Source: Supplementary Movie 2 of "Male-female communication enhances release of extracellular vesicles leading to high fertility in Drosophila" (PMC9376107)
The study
The authors use genetically encoded reporters in Drosophila melanogaster females to ask how the spermathecal secretory cells (SSC), a gland layer around the capsule where sperm is stored, handle and secrete vesicles, and whether mating affects this.

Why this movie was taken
It is a close-up view of the endosomal system in live SSC. The cells express CD63-GFP (green), a tagged mammalian tetraspanin used to mark endosomal membranes and extracellular vesicles; LysoTracker Deep Red (shown red) stains acidic compartments. CD63-GFP can also label the end apparatus reservoir, the membranous structure that collects secretion. The white arrow marks a large endosome in the cytoplasm next to an end apparatus reservoir. Single panel; mating status is not stated. The text gives one stack every 7 s for 10 min; the printed clock runs from 00:07 to 10:02, read here as min:s although labelled 'sec'. Scale bar 5 µm.

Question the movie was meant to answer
What do the CD63-GFP compartments of live SSC, especially the arrowed endosome and its contents, look like over ten minutes, and do they change?

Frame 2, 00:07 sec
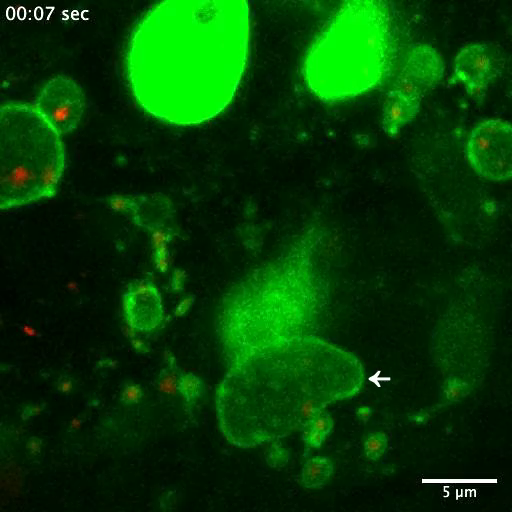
Spermathecal secretory cells are gland cells that supply the lumen where females store sperm. Each passes its products into an end apparatus, an apical extracellular reservoir joined to that lumen by a cuticular canal [PMC5427495]. CD63 is a tetraspanin that travels through endosomes: limiting membrane can bud inward to form intraluminal vesicles, and the compartment may then fuse with a lysosome for degradation or with the plasma membrane, releasing those vesicles as exosomes. This movie asks which behaviours the cells' CD63 compartments show over ten minutes.

The cells already hold endosomes from under 1 µm to several micrometres across. The arrowed one, roughly 10 µm long, has a continuous CD63-GFP limiting membrane and a dimmer lumen that is grainy and holds a few faint CD63 spots, consistent with intraluminal vesicles mostly too small to resolve individually. It is indented on one side, where smaller CD63 compartments cluster, and abuts a diffuse, tapering CD63-rich body that is probably the end apparatus reservoir. Two intensely filled bodies are probably reservoirs too; one already has a round, unlabelled core, perhaps where the canal begins, although saturation hides the rest of their interiors. LysoTracker marks discrete spots within or against several endosomes rather than filling the large lumens, suggesting acidity is concentrated in small subcompartments or attached lysosomes. Contact alone does not show fusion or secretion; that needs the coming frames.

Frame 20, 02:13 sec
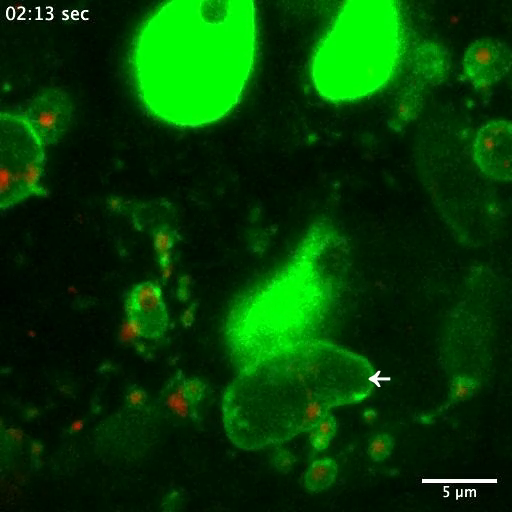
The arrowed endosome stays closed for these two minutes while its CD63-rich contents keep moving. Faint clumps sit in different parts of the lumen from one seven-second image to the next between 00:07 and 00:42. From about 01:10 a CD63-rich tuft is anchored at the wall away from the arrow, and it changes form almost every image: a lump, a finger with a bead at its end, a spike, an arc. The limiting membrane beside it and the small compartments docked at the indentation change much less, so focus jitter alone is a poor explanation. Probably these are intraluminal vesicle clusters, some free and some tethered to the wall, although writhing infolds of the limiting membrane would look similar and no budding event is resolved. The endosome keeps its membrane and indentation against the reservoir, with no sign of the collapse expected from full fusion.

Most acidic bodies brighten over the same interval, including the spot at the indentation, in compartments spread across the field. LysoTracker loading, progressive acidification or a shared depth change could do this. The signal does not spread through the large lumen.

The neighbouring reservoir also brightens. Secretion could add CD63, but a slow focus shift is the likelier cause, because its edge sharpens while distant compartments fade or change cross-section.

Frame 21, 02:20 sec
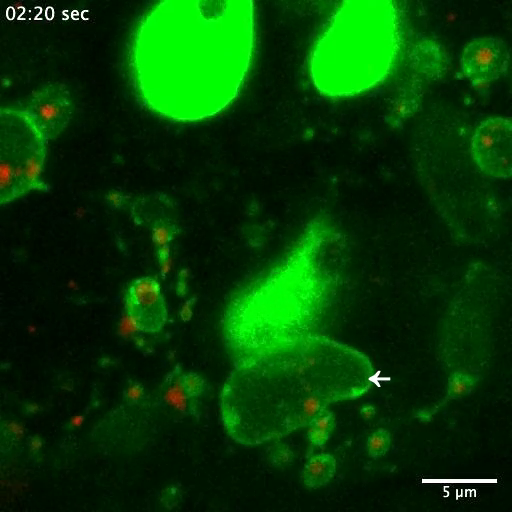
Inside the arrowed endosome the CD63-rich tuft rearranges within these seven seconds. At 02:13 a bead sat in the lumen just off the wall away from the arrow; now the bead is gone and the tuft is one compact mass against the limiting membrane. The docked compartments and the membrane next to it look unchanged, so movement of a tethered vesicle cluster or membrane fold fits better than a new focal plane, although one interval cannot tell those two structures apart.

Most other compartments simply move together by about 0.2 to 0.4 µm. The tissue has made such small steps repeatedly over the past two minutes, so this is one of a series of jolts rather than transport of any single compartment. The endosome keeps its indentation and closed membrane against the reservoir, and the LysoTracker spot and docked compartments travel with it, which supports stable attachment but not merging.

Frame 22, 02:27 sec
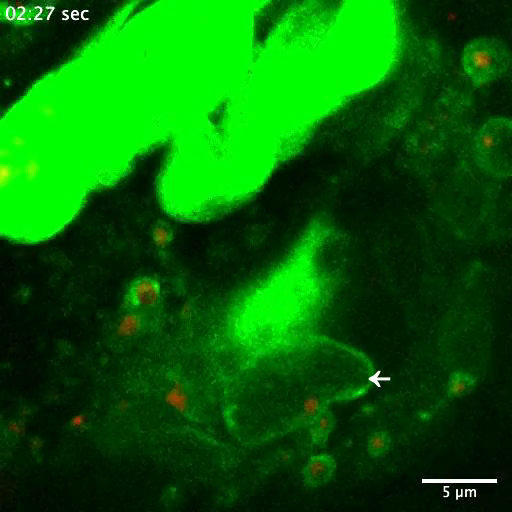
The tissue probably swung aside during this seven-second interval, and the secretory cells did not discharge their reservoirs. CD63-GFP-rich material abruptly extends from the two intense reservoirs and ends in two rounded lobes, which match displaced copies of that pair about 13 µm away. Parts of the old reservoir outlines persist within the mass, and nearby LysoTracker spots keep their positions beneath the glare. That pattern suggests one image combining the tissue before and during a movement. A contraction of the organ's muscle could cause this, as could a nudge or slip of the preparation. Rapid swelling or leakage of the reservoirs is less likely, since the mass is lobed and mostly sharp-edged.

The arrowed endosome keeps its outline, indentation and local acidic spot, so it has not fused or emptied. Its membrane and many small CD63 compartments look dimmer, as blended positions would make them, so this is not evidence of CD63 loss. Faint membrane lines beside it probably belong to displaced tissue.

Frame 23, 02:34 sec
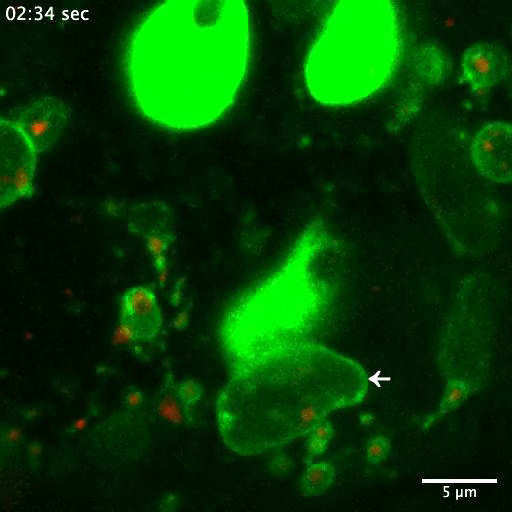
The tissue has settled after a brief lurch, and the secretory cells show no sign of having discharged anything. The broad CD63-GFP mass is gone within seven seconds, leaving two separate, smooth-edged reservoirs with no residue in the cytoplasm between them. Leaked or secreted material would be unlikely to clear that fast or completely, so this strengthens the case for movement, probably a muscle twitch of the organ or a slip of the preparation. Compartments settle about 0.4 to 0.9 µm from their positions during the lurch, by uneven amounts, so the tissue probably deformed or tilted slightly.

The arrowed endosome comes through intact. Its membrane is crisp again, confirming that the dimming was not CD63 loss, and its indentation, clumps and local LysoTracker spot remain. The small CD63 compartments stay docked there, so the attachment withstands jostling. The adjoining reservoir now overlaps the endosome's edge more broadly, but the membrane boundary is still traceable, favouring close apposition over fusion.

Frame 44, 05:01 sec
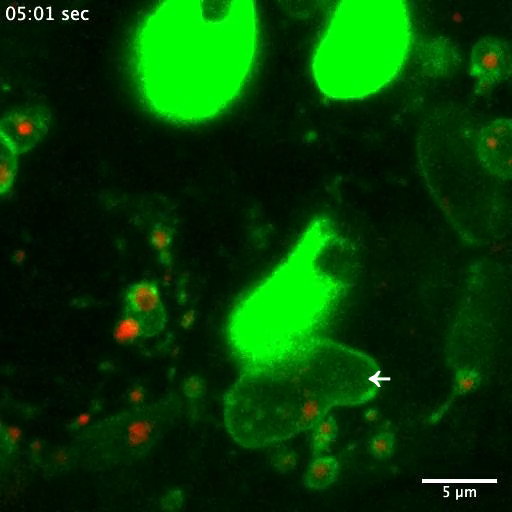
The arrowed endosome's lumen is now visibly busy with moving CD63 puncta, while the compartment itself stays closed. The wall tuft breaks up from about 03:30, and by 04:19 several bright spots are set back from the membrane. From then on most of them are in new places, merged, split or gone in each seven-second image, including some near the arrow at about 04:33 to 04:47. One punctum close to the acidic spot holds its place over the same images, and the docked compartments outside do too, so focus jitter cannot explain the rearrangement. This behaviour favours loose intraluminal vesicle clusters over wall folds. No motor is needed: vesicles free in a watery lumen should diffuse farther than this in seven seconds, so the steady punctum is probably tethered or part of a larger body. No budding is seen, and there is no sign of fusion with the reservoir.

Acidic compartments change too. A LysoTracker body left of the endosome holds still until 04:26, jumps about 1.6 µm against its neighbours by 04:33, and has covered about 2.8 µm by 05:01, ending within the outline of a large, faint CD63 compartment. It may be moving inside that lumen or overlying it. LysoTracker keeps rising in most other bodies, most strongly in the one beside a two-lobed CD63 compartment, through dye loading, acidification or a shared depth change.

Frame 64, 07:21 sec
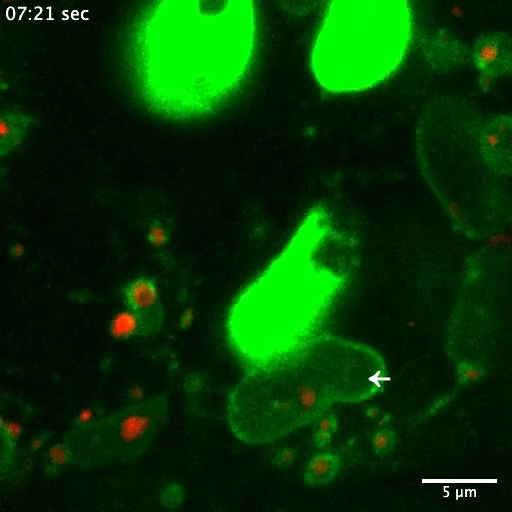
The arrowed endosome remains closed and unfused, and its lumen now separates into steady and restless contents. A second, faint LysoTracker spot, hinted at before 05:01, strengthens in the lumen, with the steady CD63 punctum about 0.5 µm from it; both hold their places throughout, as an anchored intraluminal body would. The other CD63 puncta keep changing place between images and become scarce from about 06:11, with bright patches then coming and going along the far wall. Because the steady punctum stays sharp, drift alone does not account for the thinning; clusters may have dispersed or moved to the wall. The main acidic spot lies about 0.5 µm deeper relative to the indentation while the small CD63 compartments outside stay put. This weakens my earlier suggestion of an attached lysosome and favours an acidic intraluminal body, although an overlying one is possible.

One distant reservoir blurs and dulls while the adjoining one sharpens, which fits slow focal drift, so neither change demonstrates secretion. Left of the endosome, the large, faint CD63 compartment gains a clearer outline with its acidic body still inside it. Compartments at the tissue's far left slide about 1.5 µm outward, much more than their neighbours, so the tissue is probably still deforming slowly.

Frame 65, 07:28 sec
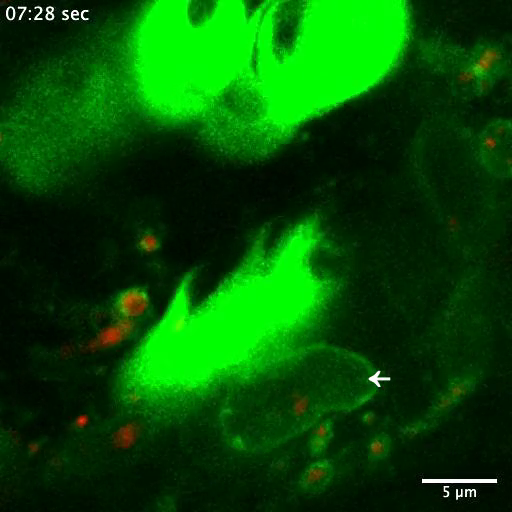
The tissue probably swung aside again, much as at 02:27, and the secretory cells give no clear sign of discharging. Within seven seconds the CD63-rich reservoir beside the arrowed endosome extends about 6 µm sideways, with ragged spikes that look like its own tapering tip repeated, and dim patches resembling the distant reservoirs lie beside and between them. The dark oval now enclosed between the distant pair sits where the gap between them was, so displaced copies have probably closed around that gap. Over the same interval most acidic bodies and small CD63 compartments shift about 0.4 to 0.9 µm the same way, one LysoTracker body smears, and large endosomes fade. One image blending successive positions fits better than swelling or leakage, whether a muscle twitch or an outside nudge caused it.

The arrowed endosome keeps its length, a shallower indentation and its traceable free edge, though reservoir glare hides the contact. Its acidic spot travels with it, supporting an intraluminal position. A bright CD63 patch is again present at its far wall, as it was in several images just before.

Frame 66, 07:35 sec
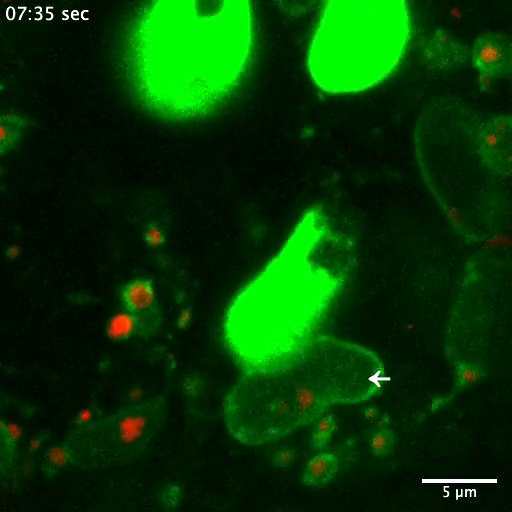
The tissue has settled again, which supports movement, as after 02:27, over secretory discharge. Within seven seconds the adjoining reservoir loses its sideways extension and regains a mostly smooth outline, and the haze between the distant reservoirs is gone; leaked CD63-rich material would probably have left residue. A LysoTracker speck faintly visible through the earlier glare now lies clear of the reservoir, as expected if that glare came from displaced tissue. Acidic bodies shift back together, mostly by about 0.3 to 0.7 µm, and the smeared one is round again.

The arrowed endosome again has a crisp free membrane, a clear indentation and its docked neighbours. Both acidic spots and the steady CD63 punctum are back in place in its lumen, so whatever holds them survived the jolt, and other CD63 spots are scattered around them. Reservoir haze still obscures the contact.

One distant reservoir keeps the unlabelled core it has shown since the start, perhaps its canal end, and the dark oval between the pair has reopened into the gap that separates them. The adjoining reservoir's end is still notched around an unlabelled space that has been visible there since about 02:00, possibly its own canal end or a neighbouring vacuole.

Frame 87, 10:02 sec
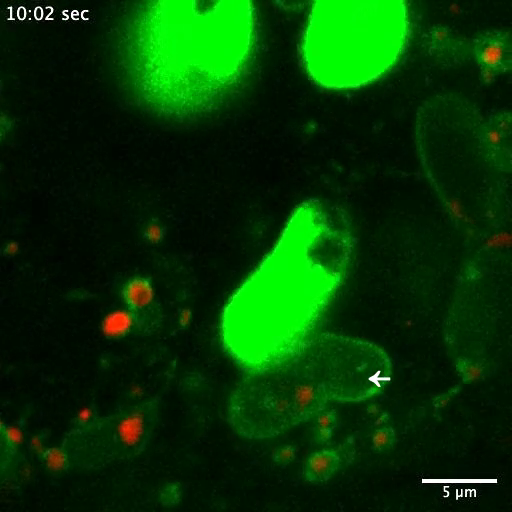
The arrowed endosome ends the ten minutes closed and unfused, and its CD63 contents are still moving although the tissue has become almost still. From 07:42 to 09:55 compartments shift only about 0.01 µm per image, against roughly 0.1 µm before, yet bright CD63 patches come and go at the far wall and most lumen spots last only an image or two. In the same images the steady CD63 punctum beside the second acidic spot barely moves. That contrast is the clearest evidence that vesicle clusters or wall folds really move inside this endosome rather than flickering with focus. From about 09:13 CD63 spots are also seen near the arrow, with a bright patch on the nearby membrane. No budding or release is resolved. The arrow end also lies about 0.5 µm further out, which could be slight reshaping or a different cross-section. Both acidic spots stay in place, so local acidity persists without spreading.

The adjoining reservoir's notch is now bounded by a faint CD63 rim, favouring an unlabelled space inside the reservoir, perhaps around its canal end, over a neighbouring vacuole. One distant reservoir gradually dims at its blunt end without a plume, so tissue tilt or drift explains this better than discharge. In the large, faint compartment to the left, the acidic body remains and is brighter.

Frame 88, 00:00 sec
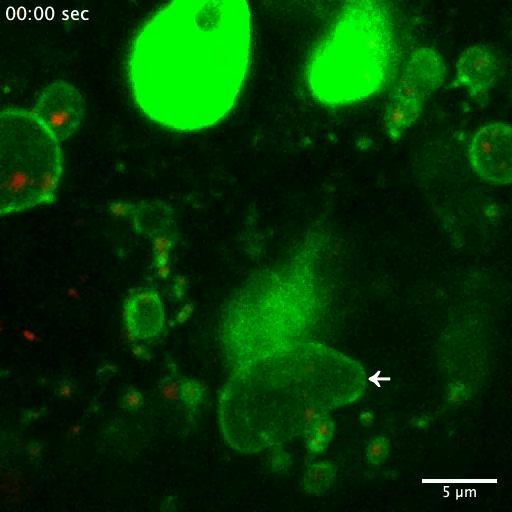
The cells have not reverted: the clock is back at 00:00, so this is the opening time point, and the abrupt differences are the ten-minute change seen in reverse.

Compared with this start, the arrowed endosome ends about 1 µm longer and slimmer, still closed, indented and against the reservoir. It has therefore not fused or emptied, though a different cross-section could mimic reshaping. Its main LysoTracker spot begins faintly at the indentation, near the docked CD63 compartments, and ends about 1 µm deeper in the lumen relative to them, consistent with an acidic intraluminal body; its second spot is not yet detectable. A CD63 clump already lies at the wall away from the arrow, so such contents did not first form at 01:10. LysoTracker is weaker at the start in most bodies that can be followed, which points to dye loading, acidification or a shared depth change across the cells rather than to one endosome maturing.

The adjoining reservoir begins diffuse and ends saturated, while many neighbouring endosomes are replaced by other profiles. Such wholesale exchange points to drift in depth rather than filling. One distant reservoir already has its unlabelled core, so that is a lasting structure, perhaps the canal end.

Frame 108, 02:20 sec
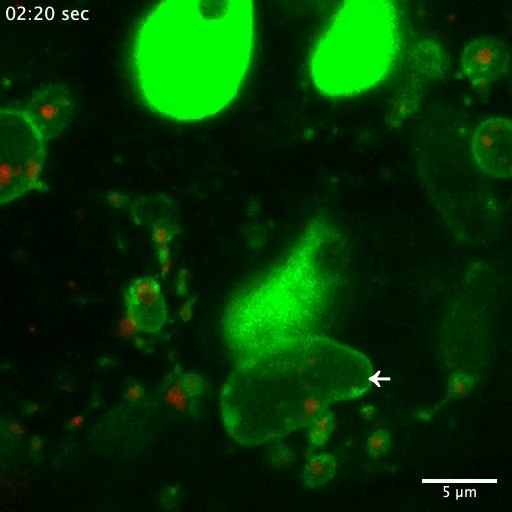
This is a replay of the opening 140 seconds, so it gives a second look rather than independent evidence. The arrowed endosome again stays closed against the reservoir while CD63-rich clumps shift place within it and the tuft at the far wall changes form between images. The opening clump lies roughly 2 µm from those at 02:20, as mobile contents allow, so they need not be the same material. A CD63 patch develops on the membrane near the arrow from about 01:10, so the late patch there was not the first.

Beside the reservoir's tapering end, a round, unlabelled space gradually gains a faint CD63 rim while the reservoir brightens. The notch seen at 07:35 is probably this lasting structure, perhaps around the canal end, rather than something the lurch created.

LysoTracker brightens in most of the bodies that can be followed, widely spaced across the field, and fades in only a few, while the far-left endosome slides about 1 µm outward. A rise shared by so many compartments fits progressive dye loading or general acidification better than chance drift of each into focus, although a layer rich in acidic bodies coming into view could also do it; one dye cannot separate these.

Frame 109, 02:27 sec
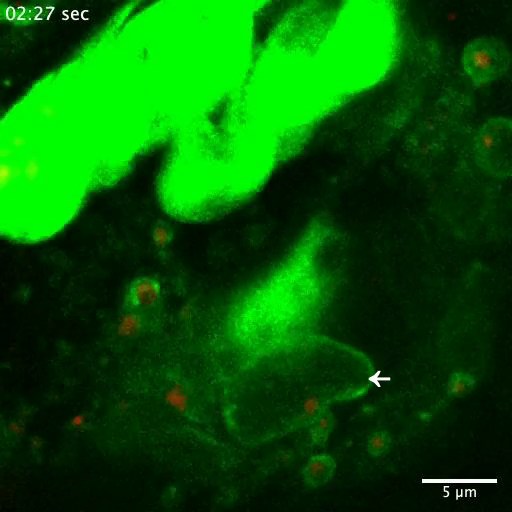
The reservoirs probably swung briefly aside with the tissue rather than filling or discharging. This is a replay, so it adds no independent evidence, but a second look again shows that the CD63-rich mass ends in two rounded lobes whose spacing closely matches that of the two distant reservoirs. They fit displaced copies of that pair, about 12 to 13 µm away, with streaks between and parts of the original outlines still in place. Since 02:34 found the tissue back within about 1 µm, a transient pull, by muscle or from outside, is likelier than a lasting slip.

The acidic bodies largely keep their positions, some visible through the glare, probably because the image blends moments before and during the movement. Blending would likewise dim the arrowed endosome's CD63-GFP membrane without protein loss. Its indentation and acidic spot remain, with no sign of emptying.

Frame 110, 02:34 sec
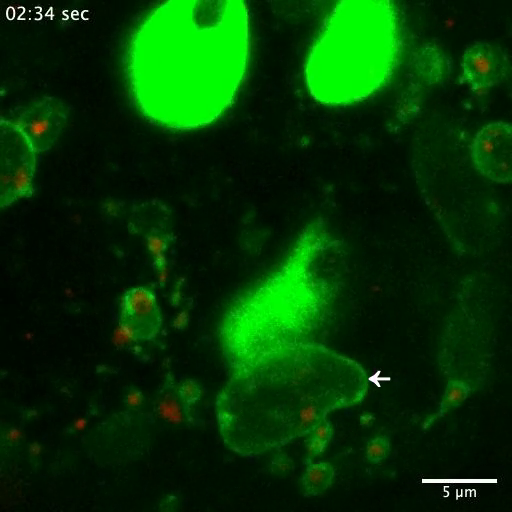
The secretory tissue has sprung back after its swing, and its reservoirs have neither emptied nor leaked. This is again a replay, not new evidence. Both reservoirs regain smooth, separate outlines, with no CD63-rich residue between them, and the unlabelled core of one is visible, so that structure outlasts the movement. Most acidic bodies settle roughly 0.3 to 0.9 µm away, mainly in the direction of the swing, which suggests incomplete recoil. A relaxing muscle would fit, but so would elastic return after an outside nudge.

The arrowed endosome moves about 0.6 µm with its acidic spot, docked neighbours and wall-side tuft, keeping its length and a closed membrane beside the reservoir. Beyond it, the small acidic endosome has a CD63 tail that now looks shorter and thicker. A thin strand already joined the endosome to the same bright end spot before the swing, so this is a lasting link, perhaps a membrane tubule or a row of adjoining compartments, that has been shifted or cut at a new angle rather than newly formed.

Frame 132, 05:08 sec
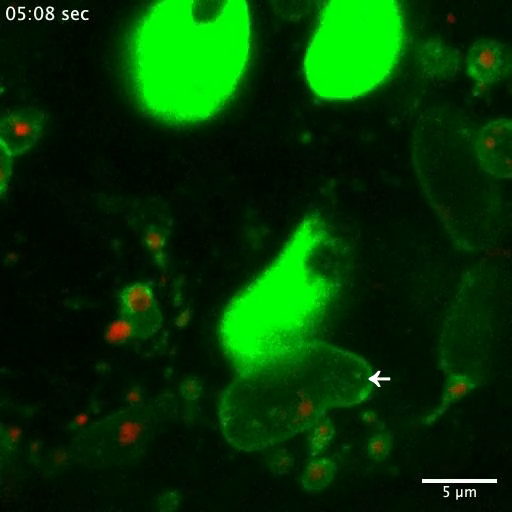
While the arrowed endosome stays closed and unfused, both its contents and one neighbouring acidic body are on the move. In this replay its CD63 puncta again change place in nearly every image after about 04:19, around one steady punctum. The LysoTracker body to its left holds still until 04:26, moves about 1.6 µm in the next seven seconds, then creeps on to roughly 3 µm by 05:08, along the long axis of the large, faint CD63 compartment. Against other compartments this is real displacement, so tissue deformation is unlikely. The first step averages at least 0.2 µm/s, within reach of a short motor-driven run, but sudden release inside a lumen or along its surface would also fit; the body lay at the compartment's tapered tip before the move and inside its outline after.

Beyond the arrow, the small acidic endosome keeps its tapering, continuous CD63 tail throughout, which favours a lasting membrane tubule over a chance alignment.

Beside the two-lobed compartment, the other acidic body brightens about threefold, and most acidic bodies rise with it to a lesser degree. That shared rise fits dye loading, acidification or a depth change across the cells more than a change peculiar to this one.

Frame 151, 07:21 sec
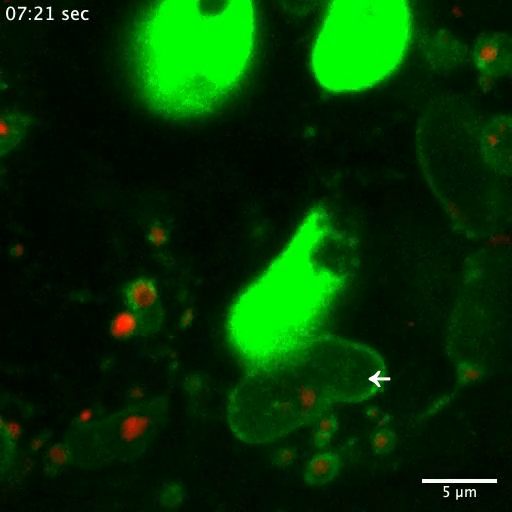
The acidic body to the left has stopped travelling. After its roughly 3 µm run it now moves only with its neighbours and stays within the faint CD63 compartment, whose clearer outline leaves it away from both ends. The movement was therefore a brief episode. As this is a replay, it is not independent evidence.

The arrowed endosome remains closed and unfused. Its main acidic spot lies about 0.4 µm deeper relative to the docked compartments, again favouring an intraluminal body. Its mobile CD63 puncta become scarce after about 06:11 and the membrane patch near the arrow fades, but the steady punctum by the second acidic spot remains distinct, so the lumen has not simply left focus.

Beyond the arrow, the CD63 tail of the small acidic endosome lengthens: from about 06:39 to 07:21 its link is thin but still unbroken, and the endosome-to-tip distance grows from about 3 to over 4 µm. A tubule may be stretching, or tilt may bring more of it into the section; fission is not shown.

One distant reservoir gradually dims at its blunt end without a CD63-rich plume, so drift remains likelier than discharge.

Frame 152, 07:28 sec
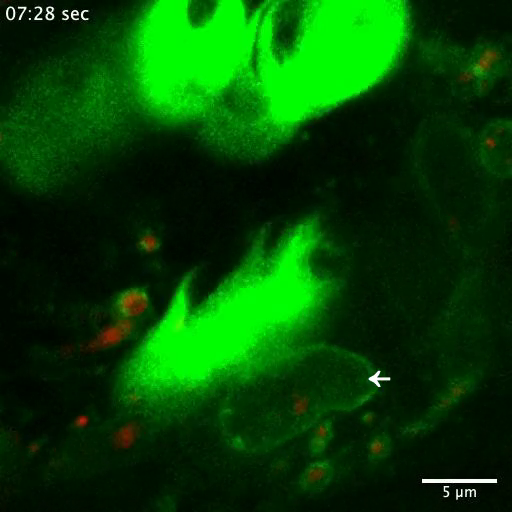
The tissue probably swung aside as it did at 02:27, with no sign that the secretory cells discharged. This is a replay, but a second look supports the blended-image reading: the ragged spikes on the adjoining reservoir resemble its own tapering tip repeated about 3 and 9 µm away. Dim CD63 patches beside and between the distant reservoirs are displaced by a similar distance in roughly the same direction, and the smeared LysoTracker body trails that way too. One image blending successive positions explains all of these.

One distant reservoir keeps the unlabelled core it had at 07:21. The dark oval between the pair occupies their former gap, so it is probably that gap enclosed by displaced copies.

The arrowed endosome keeps its closed free edge and acidic spot. The small acidic endosome, still linked to its CD63 tail at 07:21, now forms one streak with it, as blending of several positions would produce.

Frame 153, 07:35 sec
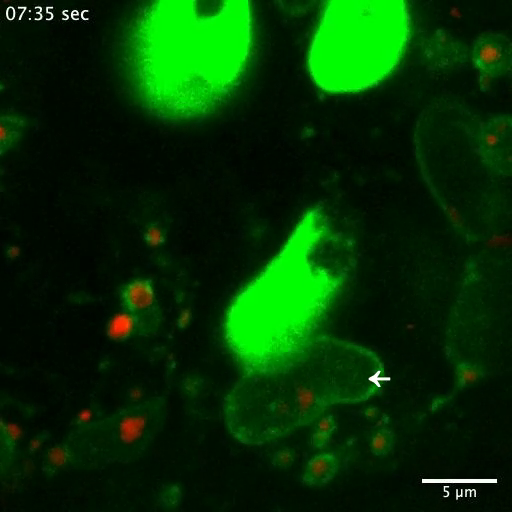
The secretory tissue has recoiled from its swing, with no sign that the reservoirs discharged. This is again a replay, so it adds no independent evidence. The adjoining reservoir regains one tapering tip beside its notch, and the extra spikes vanish without CD63-rich residue. Acidic bodies shift about 0.2 to 0.7 µm, broadly opposite to the direction in which the copies were displaced, as elastic return would produce; a relaxing muscle or an outside nudge remains possible. The gap between the two distant reservoirs reopens where the dark oval lay.

The arrowed endosome keeps its closed free membrane, two acidic spots, its steady CD63 punctum and other scattered CD63 spots, although glare still hides the contact. Beyond it, a faint CD63 thread still joins the small acidic endosome to its tail, so the link survived the swing. The tail's bright part now lies nearer the endosome, with only a faint streak beyond it, through retraction or a new cross-section.

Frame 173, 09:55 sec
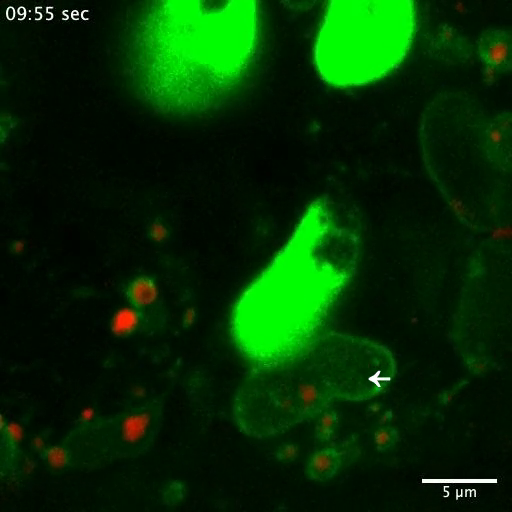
The arrowed endosome changes position and shape slightly but stays closed, with no sign of emptying into the reservoir. Its arrow end and the adjoining reservoir drift gradually about 0.5 µm the same way, while its far wall, indentation, docked compartments and main acidic spot move only about 0.3 to 0.4 µm, leaving perhaps 0.2 µm of lengthening. Because the acidic spot keeps pace with the docked compartments, tethering at the indentation or an overlying lysosome becomes plausible again.

The tissue is otherwise almost still, with no jolts, and against that calm the CD63 contents keep moving: patches come and go at the far wall, lumen spots rarely stay put for more than an image or two, and some are seen near the arrow, while the steady punctum holds its place. Moving vesicle clusters or wall folds explain this better than a changing focal plane. Beyond it, the small acidic endosome dims until little LysoTracker remains, while its CD63 tail becomes a straight strand. Drift explains this more simply than loss of acidity, and also fits one distant reservoir's gradual, plume-free dimming. As a replay, this adds no independent evidence.

